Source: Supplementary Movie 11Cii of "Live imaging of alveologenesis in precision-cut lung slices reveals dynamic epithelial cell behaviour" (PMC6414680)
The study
The authors cut 300 µm slices from the lungs of postnatal C57BL/6 mice, keep them alive in culture, and film them for hours by widefield microscopy to watch how alveoli (the gas-exchange air sacs) form and what epithelial cells do meanwhile.

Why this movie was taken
Brightfield movies of slices do not show which cell type is being watched, so this slice carries a live epithelial label. The single grey-scale channel is EpCAM-FITC, a fluorescent antibody against a surface protein of epithelial cell membranes; unlabelled cells are not visible. It is a zoomed-in 3D volume view, apparently from deconvolved z-stacks (11 planes, 1 µm apart). The printed axes show about 100 by 65 µm, and about 10 µm deep. The clock (h:min:s) runs from 0:00:00 to 12:45:00, one stack every 15 min. The white arrow was added by the authors to mark the place of interest. No drug treatment is mentioned. The mouse's age is not given for this movie; most time-lapses used postnatal day 3-4.

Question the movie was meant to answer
What, if anything, does the EpCAM-positive material at the arrow do over time, and could it belong to an epithelial cell?

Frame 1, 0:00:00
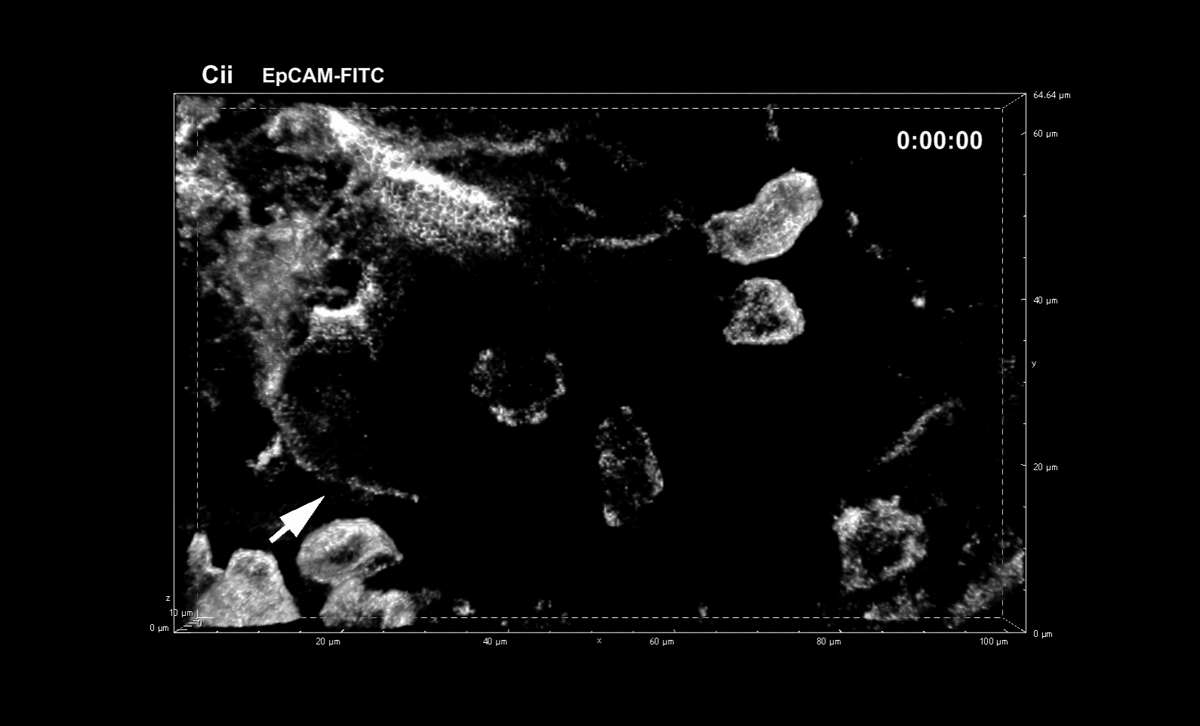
This is a slice of newborn mouse lung, probably from the first postnatal week. In the standard view, ridges called secondary septa then rise from the walls of the distal airspaces and divide them into alveoli, although live slice imaging elsewhere favours epithelium ballooning outward (PMC11949025). Two epithelial cell types line those walls: compact, cuboidal type II cells, which make surfactant, and type I cells, which spread into sheets well under a micron thick for gas exchange. Myofibroblasts, elastin and capillaries lie in the walls but carry no EpCAM, so the dark areas may be airspace or unlabelled tissue.

EpCAM antibody outlines several compact cells, most about 8–12 µm across, some as rings because the protein sits at the cell surface. Their size fits type II cells, though shape alone cannot prove it, and detached cells or macrophages that have taken up antibody are possible. A larger labelled mass, probably airspace wall, lies beside the arrow. From it a faint, curved membrane runs roughly 20 µm, about 12 µm of it past the arrow, and appears to end freely above a cluster of brightly labelled cells.

That strand could be a thin epithelial extension, or a flat type I-like cell cut edge-on. A single time point cannot separate these; the test is whether it extends, retracts or stays fixed.

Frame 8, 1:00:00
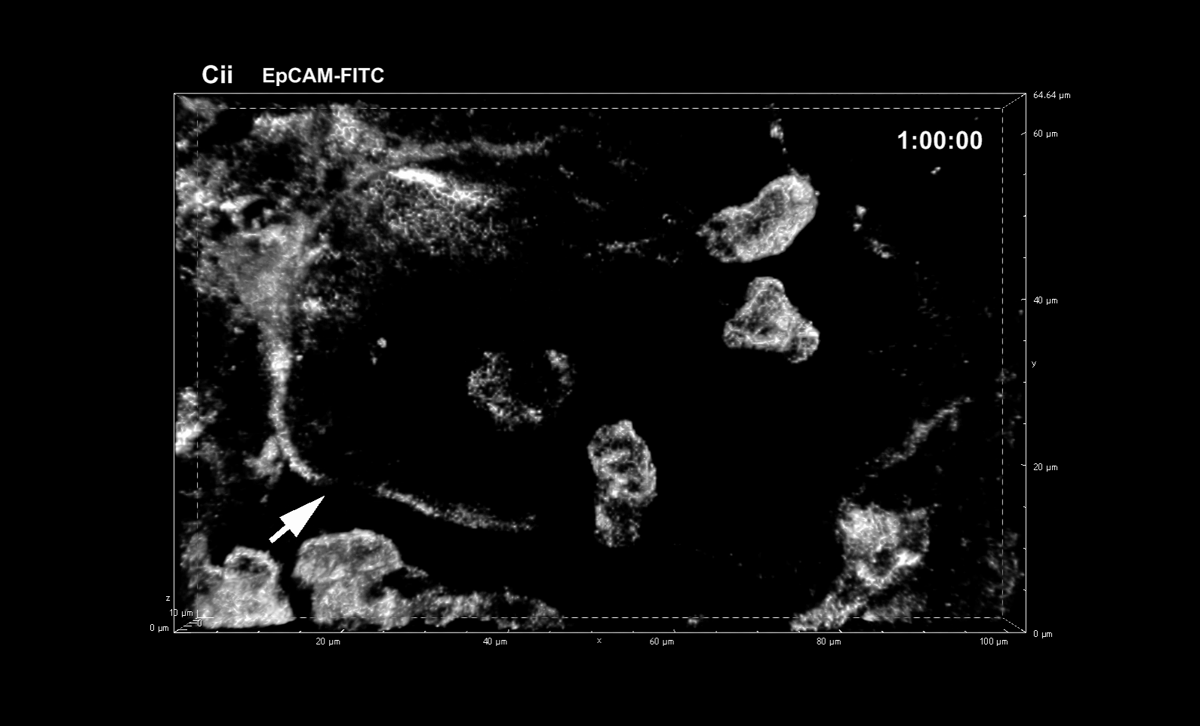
The labelled strand by the arrow now reaches about 15 µm farther into the dark space, but this is weak evidence for growth. Nearly all the gain came in one step between 0:15 and 0:30, after which the tip held still. A protrusion driven by actin could cover that distance in 15 minutes. However, over the same period more membrane appeared beside the lower cell cluster and beneath the ring-like cell across the space, while a cup-shaped membrane on the wall mass faded. Such scattered gains and losses suggest the tissue settled or tilted through the shallow imaged depth, probably exposing more of an existing thin sheet.

The wall mass now tapers into a sharper stalk, yet a gap separates it from the strand at the arrow, so their continuity is uncertain.

One compact cell changed from rounded to three-lobed from 0:15 onward, its lower lobe bulging outward. That may be active surface remodelling, since its bean-shaped neighbour barely changed.

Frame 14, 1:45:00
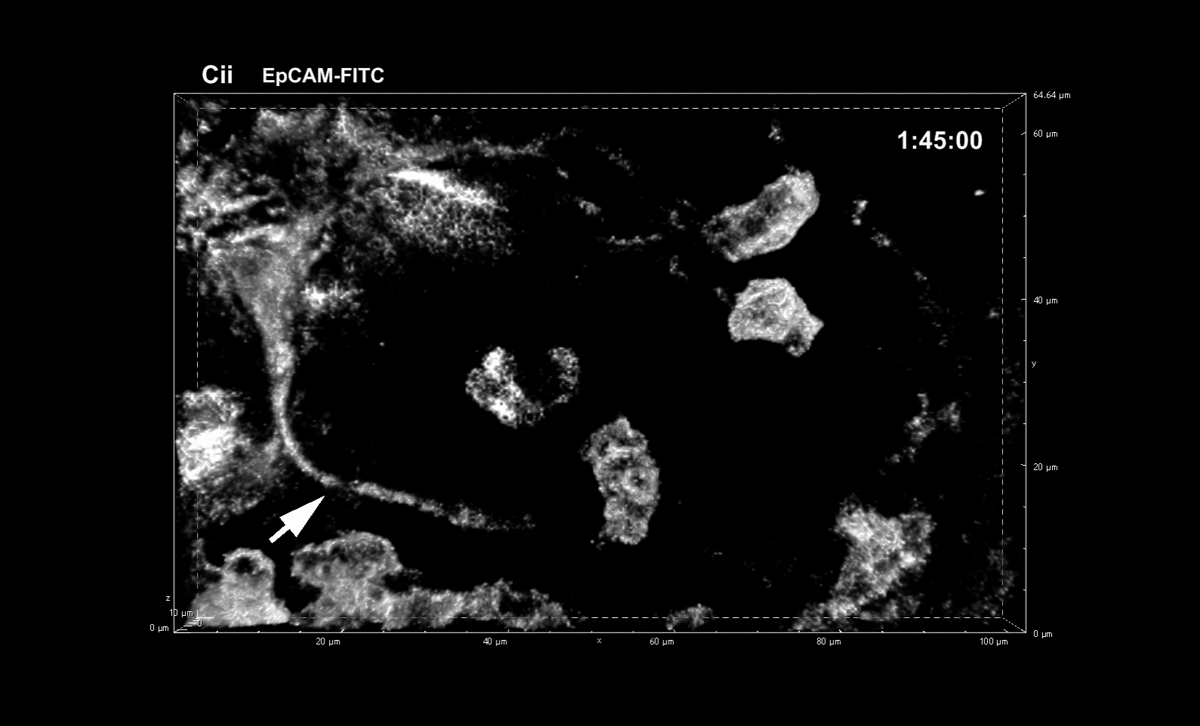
The membrane at the arrow now reads as one nearly continuous strand, running from the tapered wall mass into the dark space. The gap persisted at 1:15 and had filled by 1:30, leaving only a faint thin spot, while the far tip stayed put. This strengthens the case for continuity that I earlier called uncertain, and argues against steady tip growth. Two segments could have fused, but a linking piece of existing sheet probably came into the imaged depth: a labelled mass behind the bend and one side of the ring-like cell inside the dark space also brightened progressively, while cells of the lower cluster just below the arrow dimmed. More antibody binding alone would not explain those opposite trends.

The strand's smooth curve along the dark space would suit a thin type I-like lining seen edge-on, though a slender cell extension remains possible.

The three-lobed cell has filled out, keeping one lower lobe, and the cell beyond the strand's tip lost its waist. Both may be remodelling their surfaces, although a depth shift could contribute.

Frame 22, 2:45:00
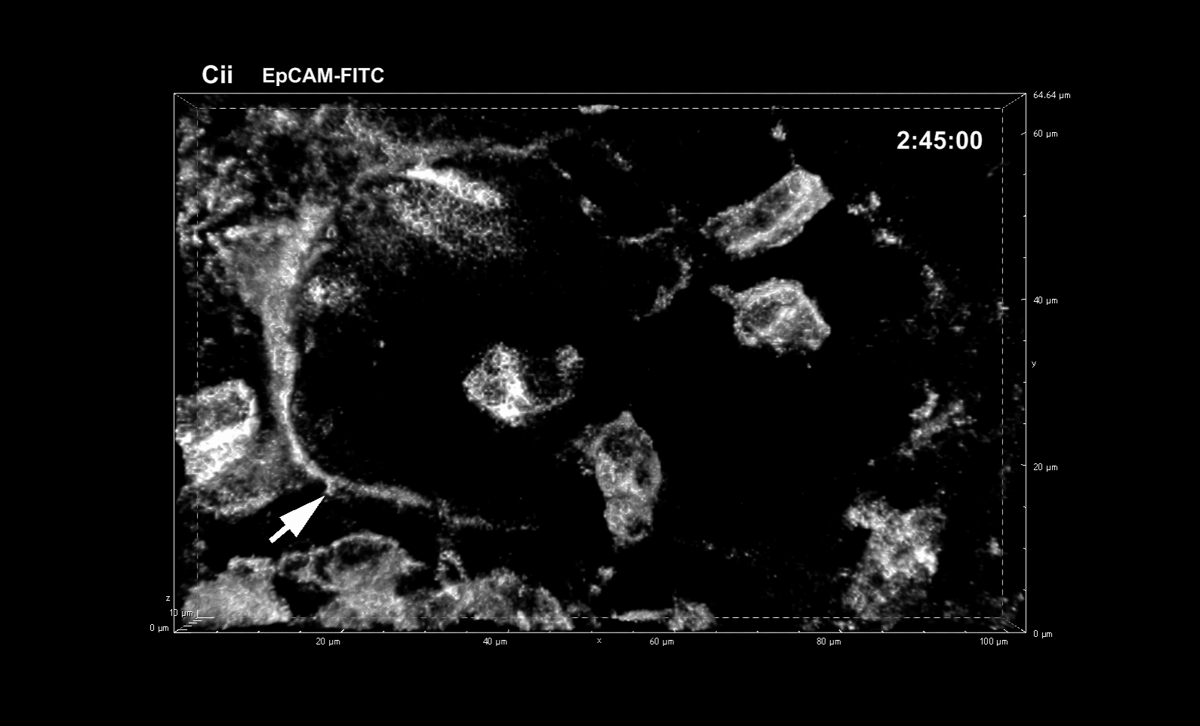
The strand at the arrow stays anchored, with its far tip in place, while small side branches appear along it. Its thin spot filled by 2:15. By 2:45 a spur 1–2 µm long points from the arrowed bend toward the lower cluster, and farther out the strand kinks where faint membrane hangs down. Below that kink, a loop of membrane had risen from the cluster since 2:15, nearly closing the gap. The epithelium could be sending out short protrusions that meet, but the spur is seen only at this last time point, and another fold of the same lining entering the imaged depth would look similar.

Depth change remains likely: the cell behind the bend resolved into a sharp-edged outline, and a curved membrane appeared near the two compact cells across the space.

The formerly three-lobed cell put out a narrow process on its opposite side from 2:00 as its lower lobe shrank into the cell outline. That local exchange suggests active surface remodelling more than tilt alone.

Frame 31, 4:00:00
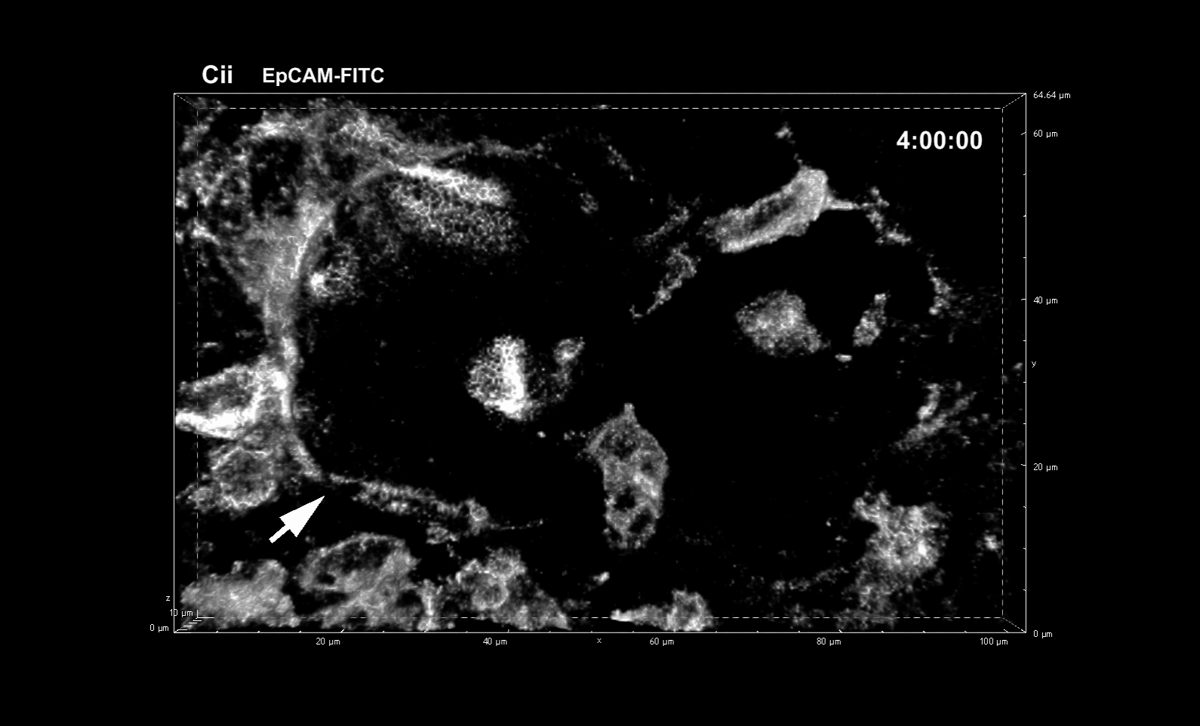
The strand at the arrow stops looking like a single membrane and becomes a double contour. At 3:00 the small spur continues as a second line under the strand, and by 3:30 the two run parallel for roughly 8–10 µm, 1–2 µm apart. The spur I read as a possible side branch was therefore probably the start of this second membrane. The pair could be the two faces of one slender epithelial extension, or the linings on either side of a very thin septum whose core carries no EpCAM.

The membrane raised from the lower cluster briefly bridges to the strand at 3:15. By 3:45 it hangs from the strand with a gap below it, so a contact may have formed and let go on the cluster side, or one fold may have crossed the imaged depth.

By 4:00 the bend at the arrow has thinned almost to a break, while the outer segment stays in place with a small knob near its end. The strand may be parting there, or leaving the imaged depth. Depth change is plausible because the mass behind the bend now resolves into a ring-like cell outline, and its brighter neighbour abruptly meets the stalk.

Across the space, the elongated cell gains a tapered process from 3:15. The formerly three-lobed cell loses its narrow process and shrinks to a diffuse patch by 3:45, perhaps sinking out of view or rounding up.

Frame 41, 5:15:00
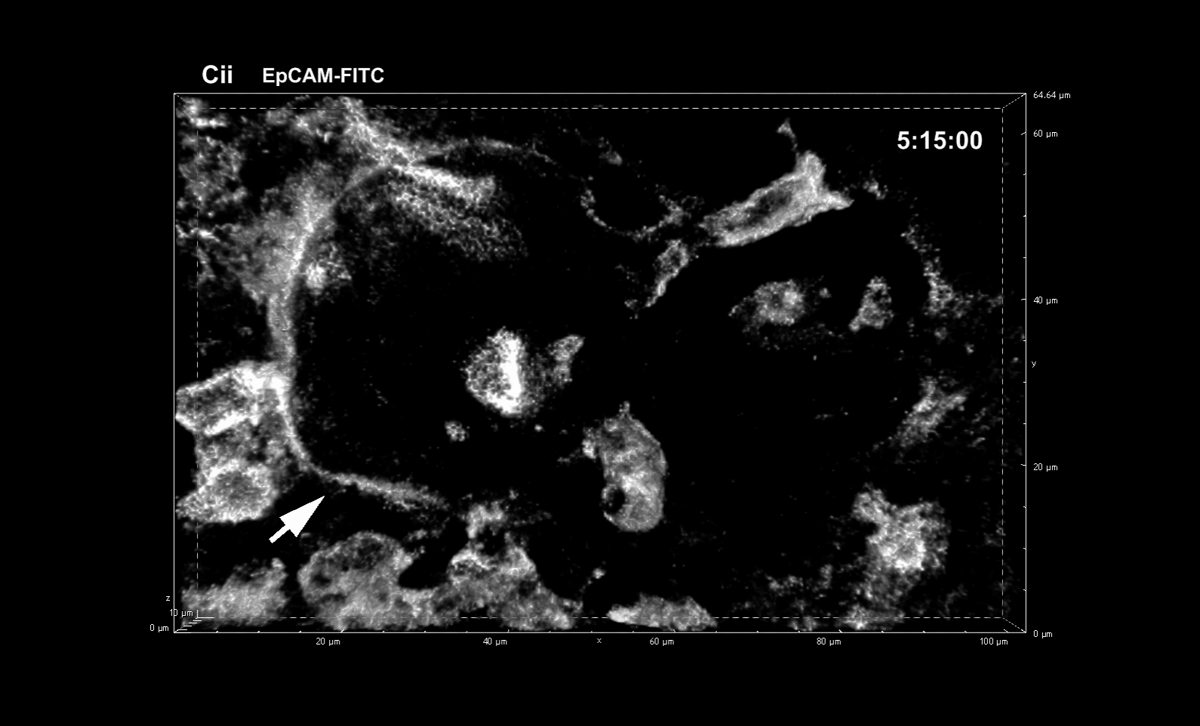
The strand at the arrow did not part: by 4:30 the near-break at the bend had filled, so my suggestion that it was breaking there now looks wrong. The two parallel membranes also merged into one denser band by 4:45. Two closely apposed membranes may have pressed together, or a sheet may have turned edge-on within the shallow imaged depth.

The change then shifted to the outer end. At 4:45 and 5:00 a thin link still ran from the strand through its former knob to the membranes rising from the lower cluster. By 5:15 the strand falls short of the knob, which stays with the cluster. The strand may have let go and withdrawn a few microns, or the link may have left the imaged depth.

The wall, stalk and strand now form one smooth curve around the dark space, and across it a scalloped membrane reaches the elongated cell by 5:00. Both favour thin airspace lining over a lone protrusion. That elongated cell's tapered process reaches specks of membrane beyond it at about 4:15, then draws back about 4 µm in small steps by 5:15. Its gradual shortening with the tip in view would suit retraction, though tilt could contribute.

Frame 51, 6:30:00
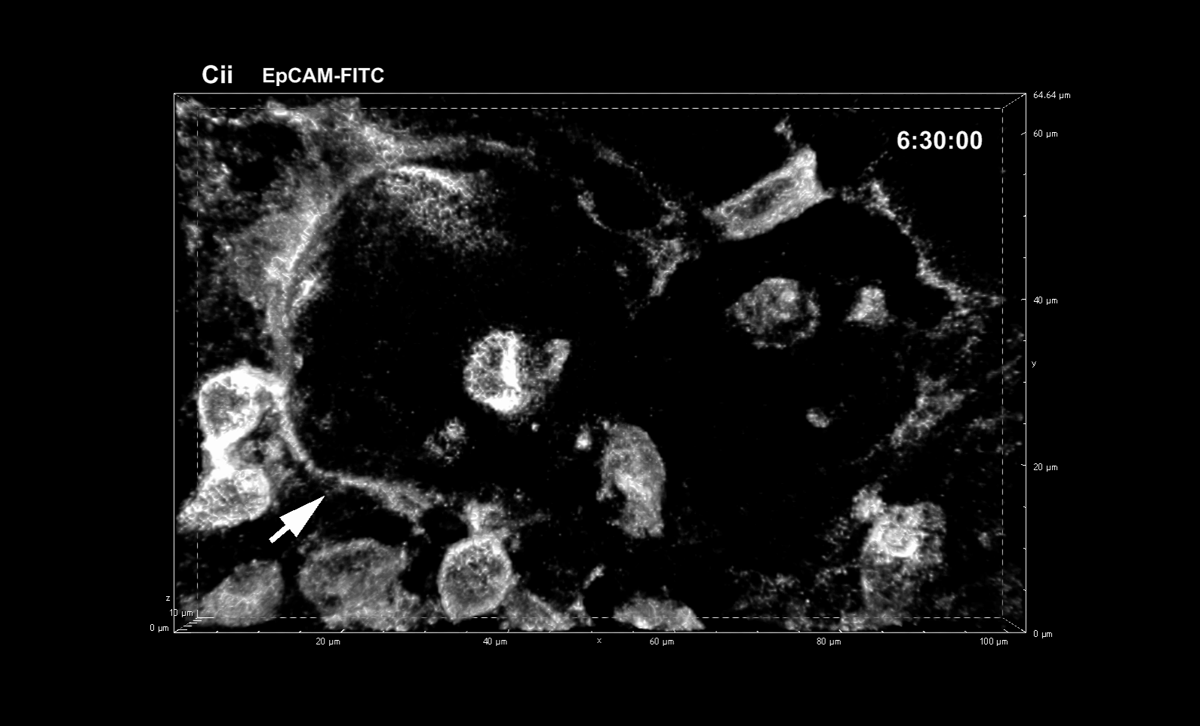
The outer end of the strand at the arrow widens into a small sheet, while its bend stays fixed. The strand keeps a blunt end until 5:45. Faint material then appears beyond and beneath it at 6:00, and by 6:15 the end flares toward the lower cluster. At 6:30 a thin, patchy arch nearly reaches the knob. The epithelium may be spreading a lamella there, or a sheet already present may be turning its face into view. Either way, my suggestion of withdrawal now looks doubtful, since the gap was short-lived.

Beside the bend, the boxy cell gains a sharp inner membrane by 5:45, then becomes a compact ring by 6:15, pressed against its neighbour. A cell in the lower cluster also resolves into a ring about 9 µm across. Both could be type II cells rounding up, but a patch across the space becomes ring-like too, and the far wall joins into a line, so a shift in depth probably contributes. The central bright cell barely changes, so any shift is not uniform.

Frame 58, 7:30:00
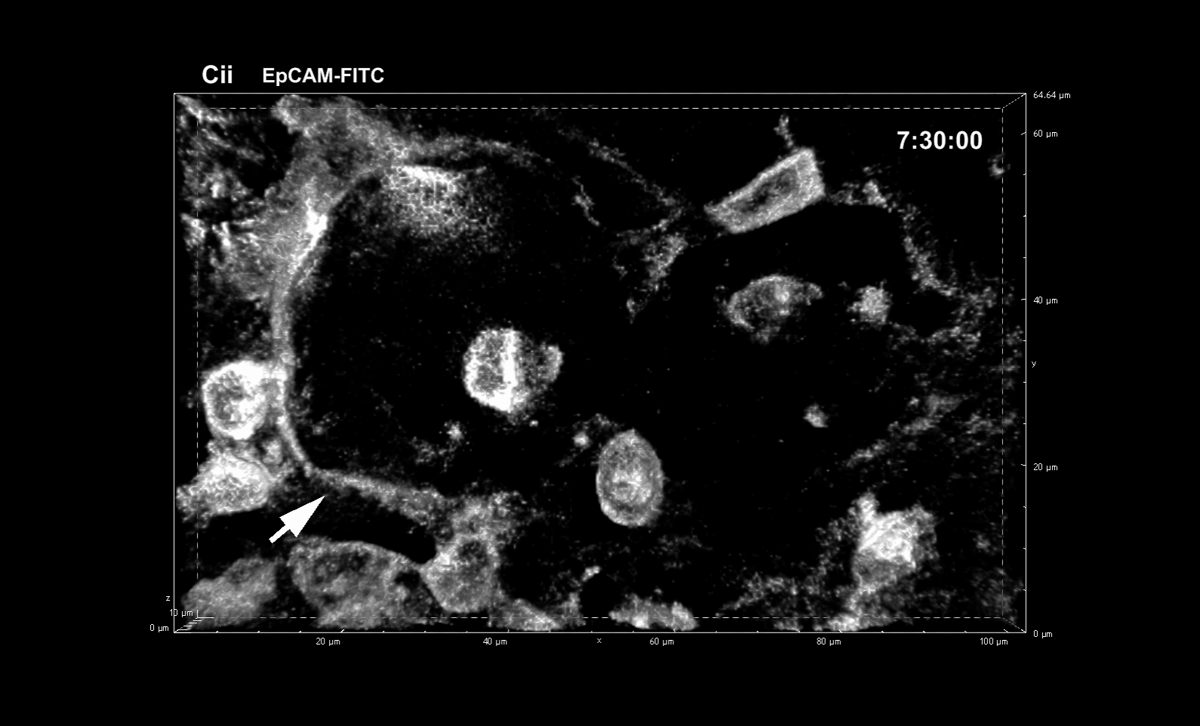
The strand at the arrow now joins the lower cell cluster, so labelled membrane runs almost unbroken from the wall mass to those cells. Its flared end lengthens by a few microns, the gap to the knob narrows by 7:15, and the two meet by 7:30 while the bend stays fixed. This renews the thin links seen briefly at 3:15 and 4:45–5:00. A spreading lamella could have made contact, but a thin type I-like sheet linking compact cells could also be coming into view.

The ring-like cell beneath the knob stays round until 7:15, then turns angular by 7:30 and gains a thin bridge to its larger neighbour. New adhesions might pull it into that shape, though a different level through the cell would look similar. Either way, my suggestion that it was rounding up looks doubtful.

Beyond the strand, an irregular compact cell loses its notch between 6:45 and 7:00 and is a smooth oval by 7:30. Its outlined area stays near 80 µm² while its length falls from about 14 to 12 µm, which fits rounding up better than sinking. The two cells beside the bend lose their bright contact by 7:00, perhaps separating, while the upper one remains against the strand.

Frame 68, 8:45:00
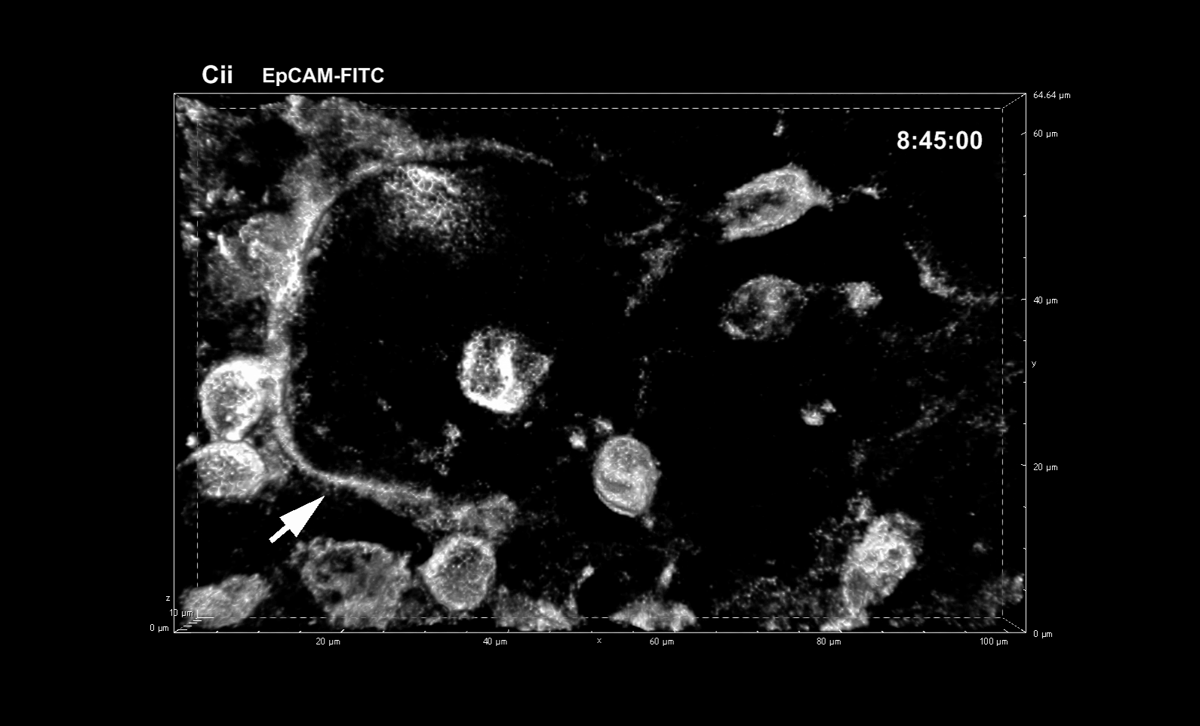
The strand at the arrow behaves as fixed lining: it keeps its path, and its corner only softens, moving by less than a micron, mostly from 7:45 to 8:30. Evened-out tension along the sheet could do that, but nothing here reports tension. Nothing grows out from the arrow. Its flared end still reaches the knob, and the knob stays on the cell below; their contact dims at 8:45 but is still about 5 µm broad, so they have not clearly parted. That cell's bridge to its larger neighbour had broken by 7:45 and its outline rounds somewhat by 8:45, so my idea that new adhesions were pulling it into shape looks weaker.

Higher on the wall, a ruffled fringe of membrane that was already present at 6:30 bulges again into the dark space at 7:45, then shrinks against the wall to about a quarter of its 6:30 area by 8:45. This could be a lamella-like ruffle dying away on otherwise stable lining, or a fold leaving the imaged depth.

Beside the bend, the lower cell rounds and by 8:45 touches the upper one again, so they did not separate lastingly. Across the space, the box-shaped cell loses its corners, either by remodelling or because another level is in view.

